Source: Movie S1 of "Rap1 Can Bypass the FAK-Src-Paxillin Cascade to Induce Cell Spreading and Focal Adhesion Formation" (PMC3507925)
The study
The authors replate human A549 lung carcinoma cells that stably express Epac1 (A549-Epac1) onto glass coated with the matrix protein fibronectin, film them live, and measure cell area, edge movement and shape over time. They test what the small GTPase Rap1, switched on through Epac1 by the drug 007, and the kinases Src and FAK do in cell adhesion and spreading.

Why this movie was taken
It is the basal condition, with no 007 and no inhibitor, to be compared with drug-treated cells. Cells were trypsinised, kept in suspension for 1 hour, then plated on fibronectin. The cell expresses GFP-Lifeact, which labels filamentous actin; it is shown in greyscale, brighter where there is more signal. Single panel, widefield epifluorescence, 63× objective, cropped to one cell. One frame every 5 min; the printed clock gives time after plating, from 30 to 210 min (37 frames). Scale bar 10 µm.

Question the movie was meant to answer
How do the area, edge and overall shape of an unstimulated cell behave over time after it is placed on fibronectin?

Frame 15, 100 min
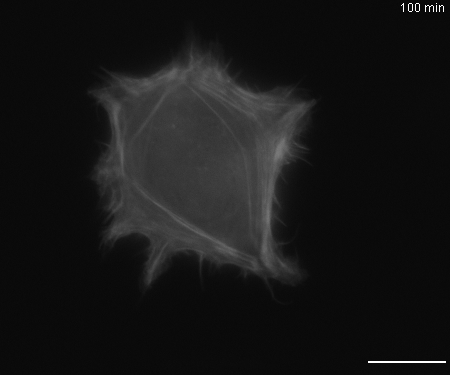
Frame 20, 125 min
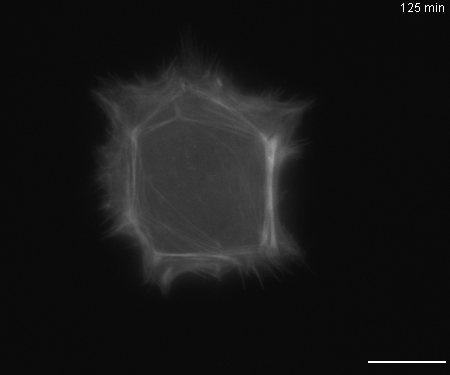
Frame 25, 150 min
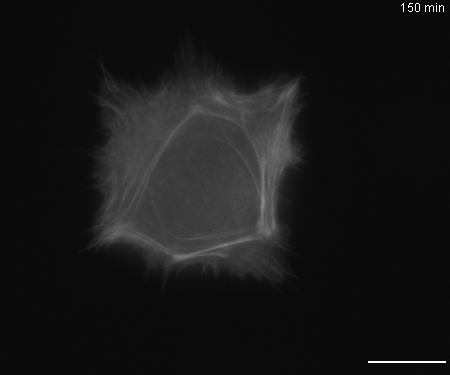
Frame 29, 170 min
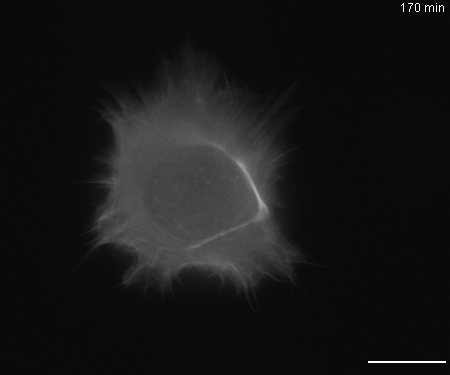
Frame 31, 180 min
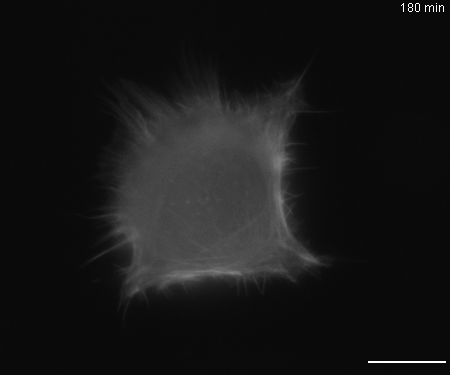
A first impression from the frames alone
Actin frame is renewed from outside: a peripheral cable forms before the inner one fades. Frames: the cell assembles a new bundle along a concave edge or within fresh lamella, and the older inner bundle then thins, at least three times. Neighbouring cables brighten meanwhile, so bleaching cannot explain the thinning. Established: arcs and stress fibres commonly form at concave edges between adhesions, and unloaded fibres can be disassembled by cofilin. Inference: load passes to newer outer adhesions and the shielded inner cable is removed. This would let a contractile cell replace its scaffold without losing its span, and predicts a measurable lag between outer strengthening and inner loss.

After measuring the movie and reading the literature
Actin cables form outside, drift inward, then fade
In one spreading lung cancer cell, actin cables form near the edge, move a few micrometres inward and disappear while new ones form outside them, but the new cable is not reliably in place before the old one goes.

What could not be tested comes first: load transfer, adhesions, myosin and cofilin were not imaged, and only one basal cell is resolvable. The test that could be run, the lag between outer gain and inner loss, came out against the claimed general order.

The first reader saw a spreading A549 cell renew its actin frame from outside, each outer cable forming before the inner one faded, at least three times. The turnover is real. Kymographs show bundles arising near the edge, sliding inward and vanishing while newer ones lie outside; 166 tracked bundles moved inward by a median of about 2.2 µm over about 35 min. Signal total is steady and fading cables do not broaden, so bleaching and defocus are unlikely before the late, hazier frames.

The order is not general. At half-times the outer cable leads in 2 of 6 pairs, and in 1 of the 3 claimed episodes. On the lower flank at 105-125 min it leads by 15 min, at all nine threshold choices; the next lower pair leads by 10 min, at seven of nine. On the right at 85-100 min a faint outer cable appears as the inner one begins to fall, but its strengthening trails by 10 min; on the left the outer trails by 12 min; neither leads at any threshold. In the late episode the inner frame shifts and collapses inward, with the right pair simultaneous and the lower outer cable trailing by 11 min.

An edge-matched comparison over all tracks is inconclusive: outer signal is at chance around and after fading, below it one frame before (perhaps a tracker effect), and slightly above it two frames before (0.45 against 0.31-0.44), which leans towards the reader. The two testable other movies, 007 and 007+PP2, show no excess of outer signal before fading.

The simplest account is continual formation near the edge, inward transport and disassembly, with release of anchors likely in the late episode. That is inferred; only the movement and loss are seen.

All the source paper's figures were viewed. Fig 1A appears to show this cell, but no figure or passage read analyses cable turnover. The biology is known: arcs move towards the nucleus and disassemble before reaching it, and cofilin removal of non-contractile fibres is reported. What remains is whether lasting concave edges impose outer-first replacement; two pairs in one cell cannot decide it.

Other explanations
1. Load handover (first reader): outer adhesions take load and the shielded inner cable is removed. For: lower flank +15 min [9/9 thresholds], next lower pair +10 min [7/9], and the marginal two-frame excess. Against: right and left pairs 0/9; late pairs 1/9 each; no excess at the other offsets or in S2 and S10. Load, adhesions and cofilin untested. About 10% as a general rule.
2. Anchor release: the inner frame contracts and is lost, new cables form afterwards. For: f27-30 brightens (ridge 36-38), shifts and collapses while outer cables are weak. Against: no adhesion marker; does not fit 105-125 min. About 55%, for the 165-180 min episode only.
3. Defocus. For: haze and shift at f27-31. Against: narrow width as the integral falls. About 5% for f9-24, 15% as a contributor at f27-31.
4. Bleaching or display scaling. Against: stable total, neighbours brighten. Under 2%.
5. Lateral merging. For: strands of the lower diagonal merge at f13-16. Against: inner and outer stay separate while the inner fades. 5-10% as a contributor.

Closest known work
Nearest opened: PMC3718327 (Vallenius review, passages): transverse arcs form from short bundles at the lamellipodium, run parallel to the edge, constantly move towards the nucleus and disassemble before reaching it. Same: origin outside, inward motion, loss. Differs: mesenchymal-migrating cells such as U2OS, arcs rather than corner-to-corner cables, no paired lag in the passages read. It cites Giuliano and Taylor 1990, 'Formation, transport, contraction, and disassembly of stress fibers in fibroblasts' (title only seen).
PMC4714978 (Tojkander 2015, passages opened): arcs fuse in centripetal flow; non-contractile fibres are disassembled by ADF/cofilin, contractile ones protected. Same: the mechanism the reader invokes. Differs: U2OS with molecular markers; no outer-before-inner order in the passages read.
PMC7877910 and PMC4167701: search abstracts only, background.
Left as new: only the unproven lag at one flank of one cell.

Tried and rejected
Single-transect peaks are sensitive to tilt, replaced by ridge following. The unmatched angle-shift null was replaced by an edge-matched one at five offsets; the apparent S10 excess after fade (0.52) shrank to 0.45 against a null of 0.42. The one-frame dip below null is not used, as tracker jumps could cause it. Half-time lags were re-run at nine thresholds; low plateaus make the left and late-right values imprecise, the sign is steadier. Lower-diagonal widths not used. Bleaching, repeated frames and general defocus rejected. S3 and S9 could not test the claim.

